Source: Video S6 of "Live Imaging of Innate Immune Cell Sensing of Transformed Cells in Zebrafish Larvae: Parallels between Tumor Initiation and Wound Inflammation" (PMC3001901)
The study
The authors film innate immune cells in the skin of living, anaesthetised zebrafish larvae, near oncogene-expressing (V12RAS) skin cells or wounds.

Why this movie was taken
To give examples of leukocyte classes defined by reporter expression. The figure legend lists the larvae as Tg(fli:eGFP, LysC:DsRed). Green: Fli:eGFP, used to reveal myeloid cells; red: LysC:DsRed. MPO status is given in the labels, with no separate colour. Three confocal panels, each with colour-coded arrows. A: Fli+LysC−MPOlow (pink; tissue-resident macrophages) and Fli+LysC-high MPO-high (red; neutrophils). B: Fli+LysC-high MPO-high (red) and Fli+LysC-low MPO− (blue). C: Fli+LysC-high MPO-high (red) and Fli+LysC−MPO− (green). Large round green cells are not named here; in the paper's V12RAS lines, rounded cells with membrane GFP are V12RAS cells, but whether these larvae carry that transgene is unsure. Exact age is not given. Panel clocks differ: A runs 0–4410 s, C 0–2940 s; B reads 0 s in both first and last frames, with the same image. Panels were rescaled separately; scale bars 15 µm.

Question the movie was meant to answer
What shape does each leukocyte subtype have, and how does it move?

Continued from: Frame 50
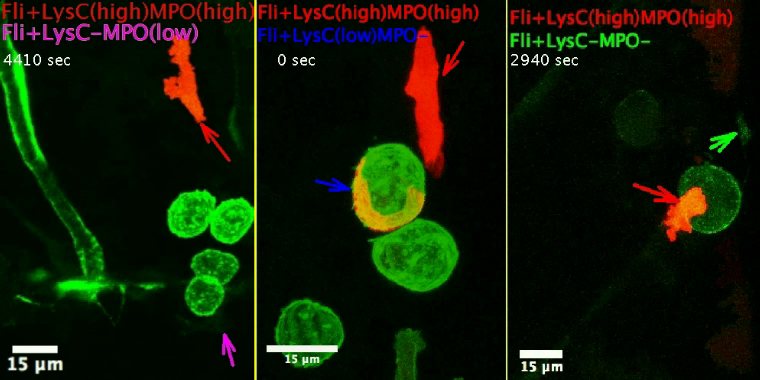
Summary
Larval skin leukocytes survey stationary cells by crawling to them, moulding against them and letting go. LysC-high neutrophils do this by remodelling their whole outline. In B, one slides about 6 µm in 20 s (40–60 s), stretches to just over 40 µm (by 180 s) and later frees its rear by about 28 µm (240–360 s). In A, others pass the vessel and round cells throughout, one stalling at the vessel base (3420–3600 s) and one squeezing between round cells. C's neutrophil stays with one round cell for most of 2940 s, apart from a brief shift away (1200–1380 s); a second visits at about 1260–1860 s. A's upper resident macrophage extends and withdraws branches while its body shifts about 45 µm in 2430 s, then leaves view; a second probes the round cells and withdraws about 20 µm, and a faint third appears at the end. C's LysC−MPO− cell enters by 60 s and travels among the round cells and neutrophil; a probable return follows by 2520 s. B's LysC-low cell remodels from a crescent into a band, then fades by about 240 s. Fine threads appear on round cells near some contacts (B 180–300 s; C 1140–1260 s), resembling the tethers this study shows elsewhere. The round cells persist, with no engulfment shown. Actin protrusion and myosin contraction probably drive the crawling; neither was imaged.

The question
Partly answered. Neutrophils are unbranched in the resident-macrophage sense, but variably elongated, lobed or forked, commonly crawling at 10–25 µm/min or lingering (A 2700 s; B 0 and 80 s; C 1440 and 2940 s). The LysC−MPO-low macrophages are slender and branched, and relocate at only about 1 µm/min while their arms probe faster (A 0, 360 and 1080 s). The LysC−MPO− cell is small and compact, often with short projections, and wanders at about 2–21 µm/min (C 240 and 1440 s). The LysC-low MPO− cell is a flexible crescent or patchwork on its neighbour (B 0, 80 and 120 s), but its locomotion remains unclear. Only a few cells per class appear, identity is sometimes uncertain, and B's second half is reversed, then frozen.

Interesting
1. C's neutrophil lingers at one round cell while A's neutrophils mostly pass by. Local adhesion or a persistent cue could retain it. The contrast is clear, the cause unknown. Measure dwell times at confirmed V12RAS and control cells, then inhibit hydrogen peroxide production or leukocyte integrins.

2. C's LysC−MPO− cell moulds around the neutrophil and both round cells, then leaves. It may be a patrolling myeloid cell or immature macrophage. Compact, highly motile, non-phagocytic metaphocytes look similar, but were reported in older larval skin, from about 15 days (PMC7237208). Contact is convincing, lineage and recognition are not. Combine a macrophage reporter such as mpeg1 with lineage tracing and tracking, comparing visits with randomised paths.

3. Thin threads arise on round cells as leukocytes withdraw: about 5 µm in B near 280 s, and roughly 10 µm in C near 1200 s. They could be membrane pulled out by adhesion or the round cell's own protrusions. Their timing is suggestive, but who makes them is not shown. Separate membrane labels for the two cells, with fast three-dimensional imaging, would tell, and would also show whether B's LysC-low cell departs, thins or is only out of focus.

